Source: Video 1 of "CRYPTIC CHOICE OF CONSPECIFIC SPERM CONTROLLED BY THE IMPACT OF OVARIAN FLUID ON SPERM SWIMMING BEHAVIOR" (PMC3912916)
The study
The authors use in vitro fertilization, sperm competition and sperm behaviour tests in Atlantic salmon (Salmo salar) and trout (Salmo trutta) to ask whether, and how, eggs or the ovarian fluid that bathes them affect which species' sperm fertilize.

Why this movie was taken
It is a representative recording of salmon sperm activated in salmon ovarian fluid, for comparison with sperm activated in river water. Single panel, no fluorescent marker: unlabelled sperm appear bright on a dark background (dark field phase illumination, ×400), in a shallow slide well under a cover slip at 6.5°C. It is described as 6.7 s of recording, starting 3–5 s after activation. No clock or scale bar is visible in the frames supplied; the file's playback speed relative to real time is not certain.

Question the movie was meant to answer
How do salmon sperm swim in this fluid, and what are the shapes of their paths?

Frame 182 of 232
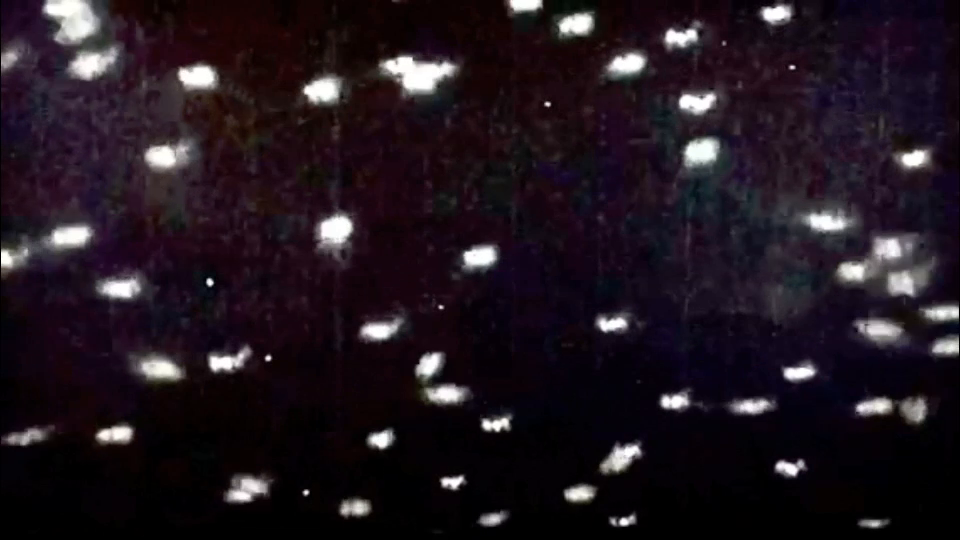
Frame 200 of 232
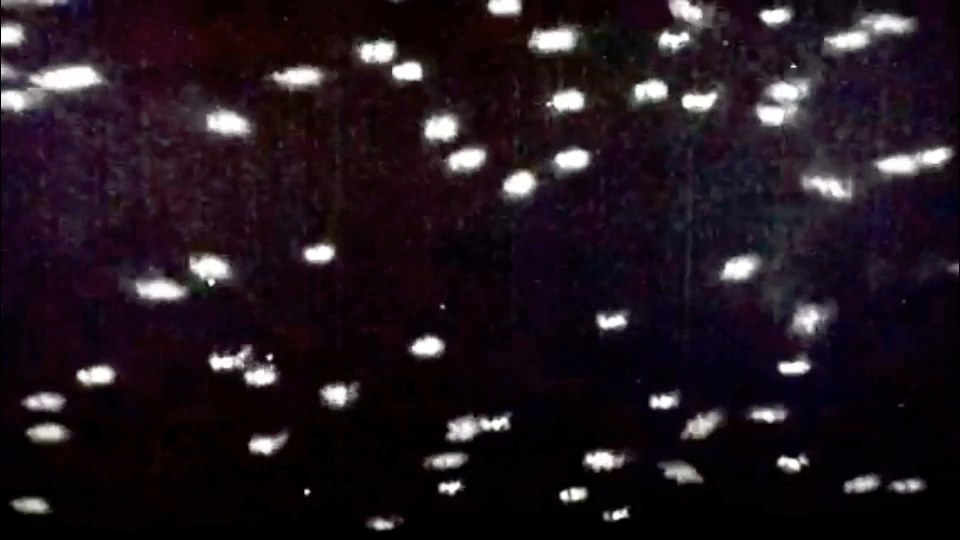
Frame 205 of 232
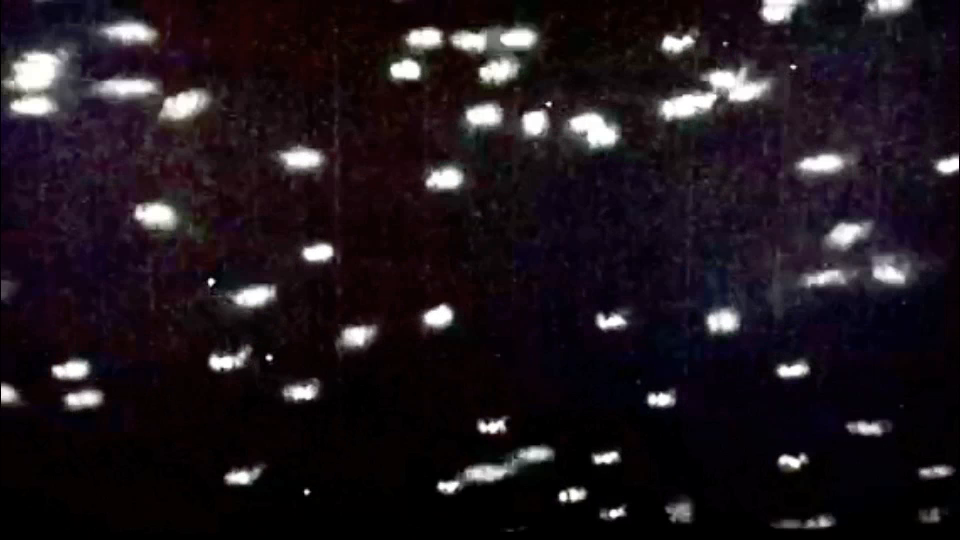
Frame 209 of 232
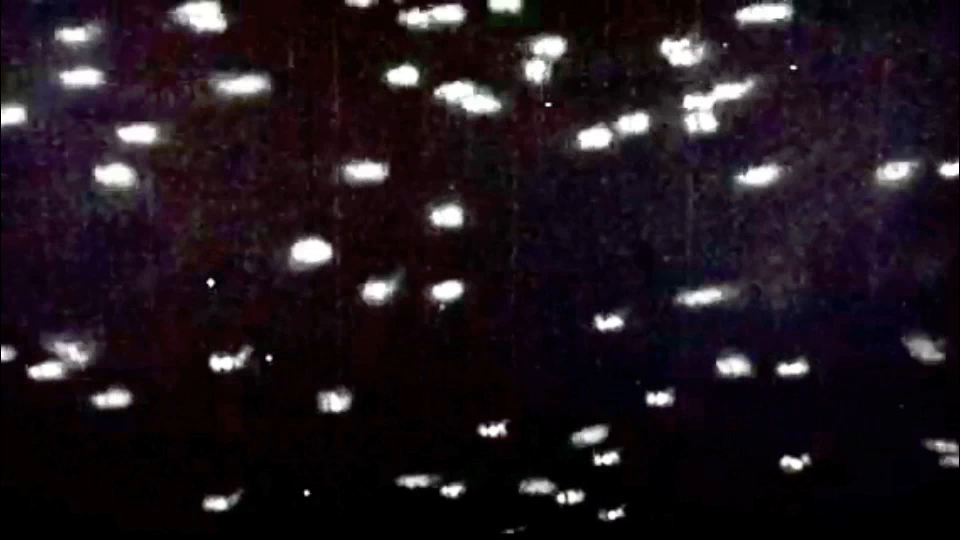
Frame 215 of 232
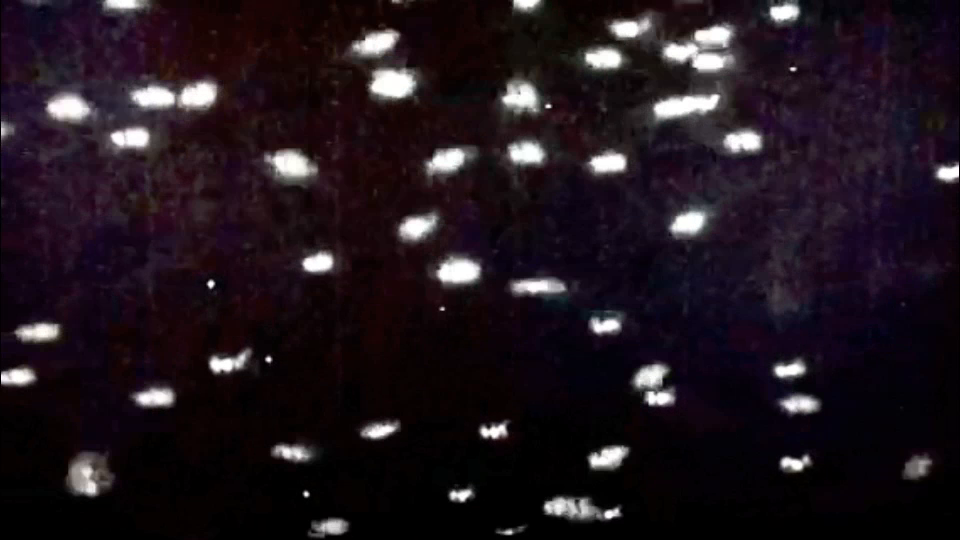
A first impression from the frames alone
A barely moving sperm shifts in steps, backward just after climbing sperm cross it. Seen: this cell does not creep smoothly. It is steady from about frames 160 to 174. A climbing sperm crosses it around 182-184, and by 193 it has moved down and slightly left by roughly one head-image. It is then still until about 205. Another climber crosses at about 208-212, and it moves down again by roughly a third of a head-image before stopping. Earlier leftward steps (about 64-77 and 140-160) also fall in crowded moments, the first as neighbours swim rightward past it. Established: a tail-driven swimmer pushes fluid backward behind it. Inference: the cell may be a loose passive tracer moved by the wake or tail strokes of passing sperm. This refines the notes' statement that passing swimmers leave motionless sperm unmoved. Its own weak beating, always toward lower left, is the main alternative.

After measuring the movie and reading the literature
Swimming salmon sperm push still neighbours backward
In one movie of crowded salmon sperm, cells that were not swimming tended to be nudged backward in the trail of sperm swimming past (22 of 27 cells), so they seem to be carried by the swimmers' wake, although the cause was not tested directly.

Not testable here: killed sperm, beads, viability, resolved tails, or a second usable movie. The cause below is inferred from one movie.

A salmon sperm that hardly moves does shift in steps. It rests near y 220 px until frame 176; a climbing sperm crosses it around frame 182, and by frame 196 it lies 33 px lower and 18 px further left. It then holds within 1 px until frame 207. A second climber crosses near frame 210; the cell drops 11 px by frame 218 and stops. Leftward moves at frames 64-77 and 140-162 are also there. Yet in frames 107-116 the same cell moved forward with two passers, and the first step starts slightly before the crossing. Automatic tests on this cell alone are uninformative, because its two climbers merge with it. Its own weak beating is not excluded.

The pooled slow cells give the better test. Behind passing swimmers they move backward at -0.313 px/frame (null 0.006, sd 0.044), in 22 of 27 cells and 49 of 67 wake episodes. This holds with the target left out, with each cell's own drift removed, and with a 45 px clear zone round any tracked blob (20 of 24 cells). It fades beyond 100-140 px and is near zero ahead; flank motion is inward. That is what a tail-driven pusher is expected to produce.

Counter-evidence is real. In cells passed from opposite directions, the push reverses sideways in 9 of 10 but vertically in only 4 of 8; split by heading, two of four intervals touch zero. Over whole passes the net shift is small (13 of 18 cells backward for the closest passes, 14 of 23 and 16 of 26 for wider ones). Fast moves also occur outside tracked wakes, at about half the rate. So the average backward push is shown; a backward step after every pass is not. Several slow cells barely move, perhaps stuck to the glass.

The paper measures swimmers. Figs 4, 5 and 6 and the passages read do not mention moved bystanders. The nearest known work I opened shows algae dragging particles in jumps and bacteria knocking colloids; sperm are already called pushers. What is left as new is the salmon case: idle sperm as wake tracers, in one movie. It is modest and expected physics.

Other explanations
1. The cell's own weak beating, always down-left: about 12% as the main cause of the target's steps. For: most of its moves do end down-left, including frames 107-116 and 132-140; fast moves occur outside tracked wakes too; y-reversal within cells is 4 of 8. Against: pooled push survives removal of each cell's mean drift, x-reversal in 9 of 10 cells, and long plateaus between passes. Not excluded for the target.
2. Centroid merging or glare: about 3%. It distorts frames 181-183 and 208-210. Against: positions on clean plateaus differ by 33 and 11 px, and the pooled effect remains with a 45 px exclusion around any tracked blob.
3. Stage drift or bulk flow: about 1%. Some slow cells stay within 1-3 px, others move in different directions.
4. Forward dragging by the passer: seen for the target at frames 107-116, so it may occur in single passes, but the pooled mean behind passers is backward.
5. Tail strike rather than flow: open; tails are not resolved. The backward zone reaches about 100-140 px, which cannot be turned into tail lengths safely without a scale.

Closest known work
Nearest opened: PMC4992151 (passages read). Microparticles among swimming Chlamydomonas in a thin chamber make loop-like moves from far-field flow and rare large jumps by entrainment. Same: passive objects shifted in jumps by close swimmers in a thin chamber. Differs: front-flagellated algae, and particles are dragged with the swimmer.
PMC11509676 (passages read): colloids among Serratia make large jumps, mostly from collisions and pushing. Differs: bacteria and beads; no backward wake in the passages read.
PMC8225031 (review, passages read): sperm are pushers propelled by pushing fluid behind them. It gives the expected mechanism; no displaced immotile sperm in the passages read.
Openings seen only: PMC10723115 (theory of tracers among swimmers) and PMC5095218 (rotation of dense semen).
Left as new: non-swimming fish sperm acting as the tracers, with a mean backward push behind passing swimmers. The search was 10 queries over open titles and abstracts, so absence is weak evidence.

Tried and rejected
Blob tracking failed in crowds; replaced by peak tracking with duplicates removed. Specks as drift control rejected, since they lie at similar positions in both movies. My first wording, that the push reverses with heading in all four quadrants as a cell's own beat would not, was narrowed: means do, but the within-cell test holds in x (9/10) and not in y (4/8). Encounter-level net displacement was weak. The target-only tests were uninformative. Water replication not possible. No physical units used: no scale bar in the movie.

